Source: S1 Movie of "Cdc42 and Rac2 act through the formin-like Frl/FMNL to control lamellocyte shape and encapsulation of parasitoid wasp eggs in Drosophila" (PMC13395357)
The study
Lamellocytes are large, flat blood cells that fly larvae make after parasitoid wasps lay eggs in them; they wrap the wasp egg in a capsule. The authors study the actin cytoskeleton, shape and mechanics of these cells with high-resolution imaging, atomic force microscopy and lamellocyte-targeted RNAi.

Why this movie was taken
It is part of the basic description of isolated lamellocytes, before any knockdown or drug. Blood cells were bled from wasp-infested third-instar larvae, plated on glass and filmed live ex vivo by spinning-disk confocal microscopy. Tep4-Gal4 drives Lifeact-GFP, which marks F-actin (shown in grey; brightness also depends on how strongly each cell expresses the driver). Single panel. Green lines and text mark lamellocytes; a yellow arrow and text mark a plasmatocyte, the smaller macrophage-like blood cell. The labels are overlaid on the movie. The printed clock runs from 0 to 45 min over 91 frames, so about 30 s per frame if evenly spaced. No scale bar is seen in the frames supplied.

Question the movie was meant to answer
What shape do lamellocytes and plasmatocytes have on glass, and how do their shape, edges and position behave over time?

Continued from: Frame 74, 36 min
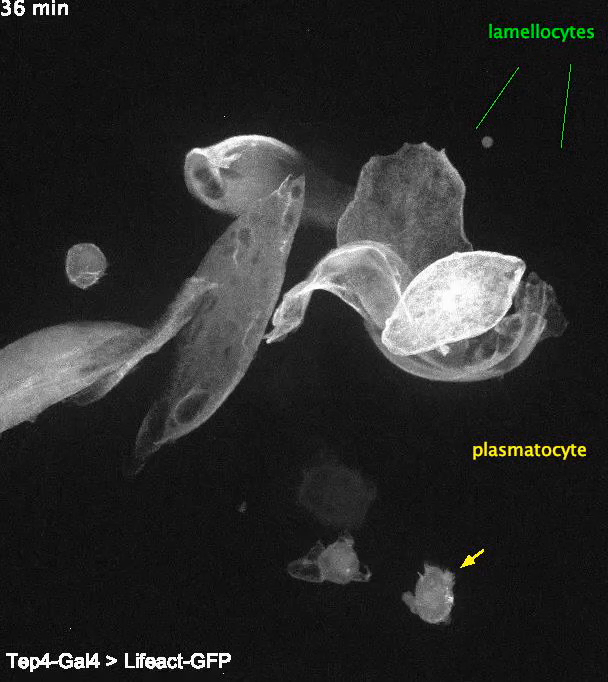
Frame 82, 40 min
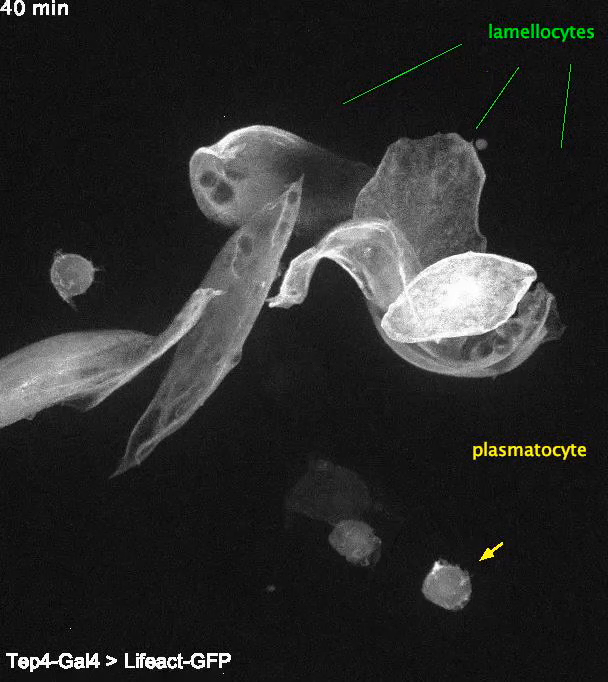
The spindle nearest the strand rolls or tilts back into a narrow, sharply pointed leaf, mostly after 38 min. As it narrows, its Lifeact-rimmed oval flattens into a slim ellipse and then into lengthwise lines. A soft vacuole turned partly edge-on would look like this, and so would a closing crease, although the oval's long persistence before now favours a compartment. A small Lifeact-rich loop at its upper corner shrinks into a straight edge by about 39 min, as a curled tip flattening would. The reopened cell exposes a third Lifeact-poor round area, probably as its flap unfolds off it. The strand's end stays free, and the oval cell keeps its rim.

The labelled plasmatocyte narrows into a point, extends a spike, then withdraws it within about 30 s; it rounds up with a Lifeact-rich patch on that side, plausibly collapsed protrusion actin. The lowest plasmatocyte swaps its veil to the opposite side by 38 min, then retracts most of it and shifts over half a diameter to touch or overlap the faint cell, which spreads a thin, angular margin. The one by the spindles regrows spikes.

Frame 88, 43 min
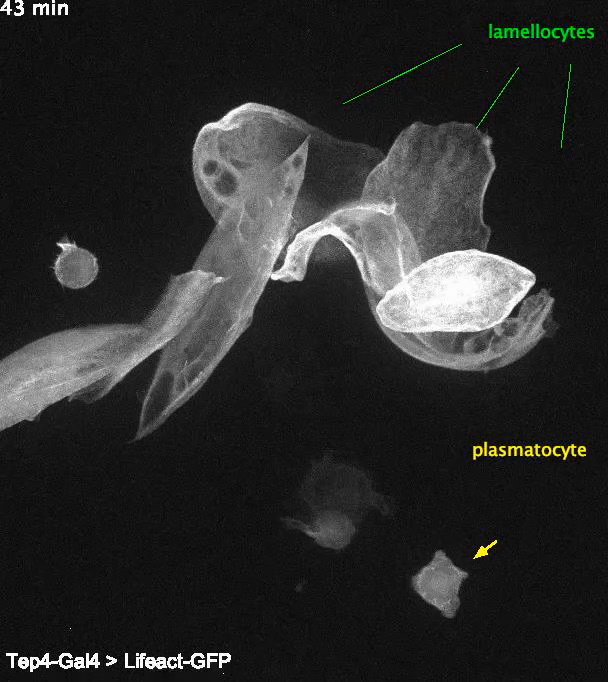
The spindle nearest the strand opens again into a broad band, mainly from about 41.5 min, and its long, thin lower point becomes blunter. Both tips shift the same way past the oval cell, which turns by roughly 10° but hardly moves, so the spindle slides or is carried along its length while it unrolls, rather than extending. Wavy Lifeact lines appear where it overlaps the reopened cell, probably creases in one or both sheets. The reopened cell lifts, and its dim middle now shows below the strand's arch; the outer spindle's folded end widens too. Such shared timing favours fluid-driven unfolding. The oval cell keeps its rim.

The labelled plasmatocyte stays rounded until about 41 min, then sends blunt processes from opposite sides by about 42 min and becomes star-shaped, then angular, so it remodels without a lasting front. The lowest one widens a veil away from the faint cell, then within about 30 s swaps it for a fibrous process on another side, while the faint cell becomes ragged. The one by the spindles gathers its spikes into a single Lifeact-rich tuft.

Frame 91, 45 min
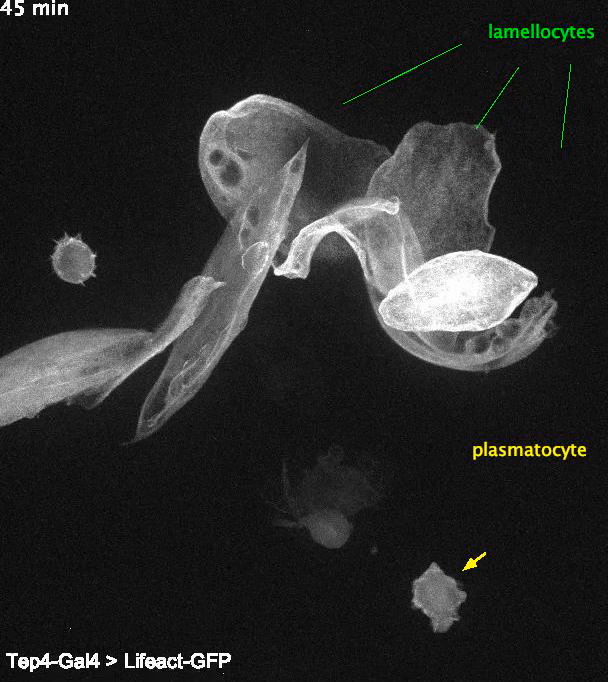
The spindle nearest the strand begins rolling or tilting narrow again, and its sheet probably creases as it does. A hooked Lifeact-rich line appears mid-cell within about 30 s and then widens into an open arc, while a narrow, bright-edged loop sharpens near its lower end. Creases forming as the sheet narrows could explain both, although local cortical actin assembly, or the earlier rimmed oval seen nearly edge-on in the case of the loop, could contribute. The reopened cell carries its round, Lifeact-poor areas along almost unchanged, and the oval cell still keeps its rim.

The labelled plasmatocyte briefly bulges into lobes with Lifeact-rich patches, then ends ringed by short knobs, about a quarter of a diameter away. The one by the spindles disperses its tuft into spikes around its perimeter. The lowest stays put while long fibres fan out between it and the ragged faint cell; their owner is unclear.

Over 45 min, the clustered lamellocytes have mostly bent and refolded without clear crawling. The plasmatocytes have continually rebuilt their edges, and their back-and-forth shifts leave each of the three only about 1.5–1.8 diameters from its start, in different directions.

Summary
Lamellocytes form broad, thin sheets, known from other work to wrap wasp eggs. Here the clustered ones behave as flexible sheets whose F-actin is concentrated at rims and folds. One opens abruptly by 3 min, collapses by 13 min and reopens by 17 min. The spindle nearest the strand repeatedly switches between a narrow leaf and a broad band (opening by 24 min, narrow at 40, open at 43, narrowing at 45). Such reversals, often shared by neighbours, suggest passive bending in moving fluid, although contraction is not excluded. The oval cell keeps its actin-rich rim throughout, but it turns about 20° and back, narrows by roughly a tenth and becomes a pointed lens between about 25 and 32 min. The faint cell, probably a weakly expressing lamellocyte, is the clearest sign of active edges: it extends and withdraws a looped process at 5–9 min.

Plasmatocytes rebuild their edges within 30 s to a few minutes. The labelled one blebs at 5 min, recovers by 8, combines blebs with ruffles at 19, polarises briefly at 28 and ends knobbed. The lowest one joins or overlaps the labelled one by a strand at 34–35 min, and their bodies approach by nearly half a diameter as it shortens. The three end about 1.5–1.8 diameters from their starts.

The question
The movie answers partly. Lamellocyte shape is clear: large sheets, flat, curled or spindle-like when rolled or seen edge-on, with smooth to jagged edges (0, 8, 32 and 45 min). They bend, slide and swing but stay clustered, without clear crawling. Plasmatocytes are compact and round to angular, with changing spikes, veils, tails and blebs (0, 8, 19, 32 and 45 min). They shift back and forth, sometimes half a diameter in 30 s, but accumulate modest displacement in different directions, which uniform drift alone does not explain. This fits earlier ex vivo work in which third-instar hemocytes did not migrate but spun about a central axis (PMC3252279). Active migration remains unproven, because lamellocytes move too, one cell slides past at about 3 min as if carried, and flow was not measured. Attachment, thickness and absolute size cannot be judged, and few cells were filmed.

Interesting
1. Lamellocytes refold reversibly while carrying round areas almost unchanged (3–17 and 24–45 min). Their sheets may be elastic or intrinsically curved, which could help wrapping. Confidence in refolding is high, in the mechanism low. Three-dimensional imaging with tracer beads under controlled flow, with and without actin inhibitors, would separate fluid forces from contraction.

2. Lamellocytes contain round Lifeact-poor areas, and one large oval with a Lifeact-rich rim keeps its identity in the spindle from about 21 to 39 min before flattening as the cell narrows. Actin-lined vacuoles are plausible, since the same study describes F-actin rings around vesicular structures in lamellocytes lacking capping protein A; the nucleus, other organelles or, for smaller rings, creases remain possible. Confidence in the exclusion is high, in identity low. DNA, lysosomal and membrane dyes would identify them.

3. Plasmatocytes move between blebs, spikes and veils, sometimes side by side (5–8, 19 and 25–32 min). Local cortical tension, actin polymerisation or membrane attachment may select the protrusion, as in other cells (PMC3989058). Confidence in the switching is high, in the cause moderate; culture stress is possible. Myosin and membrane reporters with Rho-kinase or Arp2/3 inhibition would test this, with viability dye and in vivo imaging as controls.

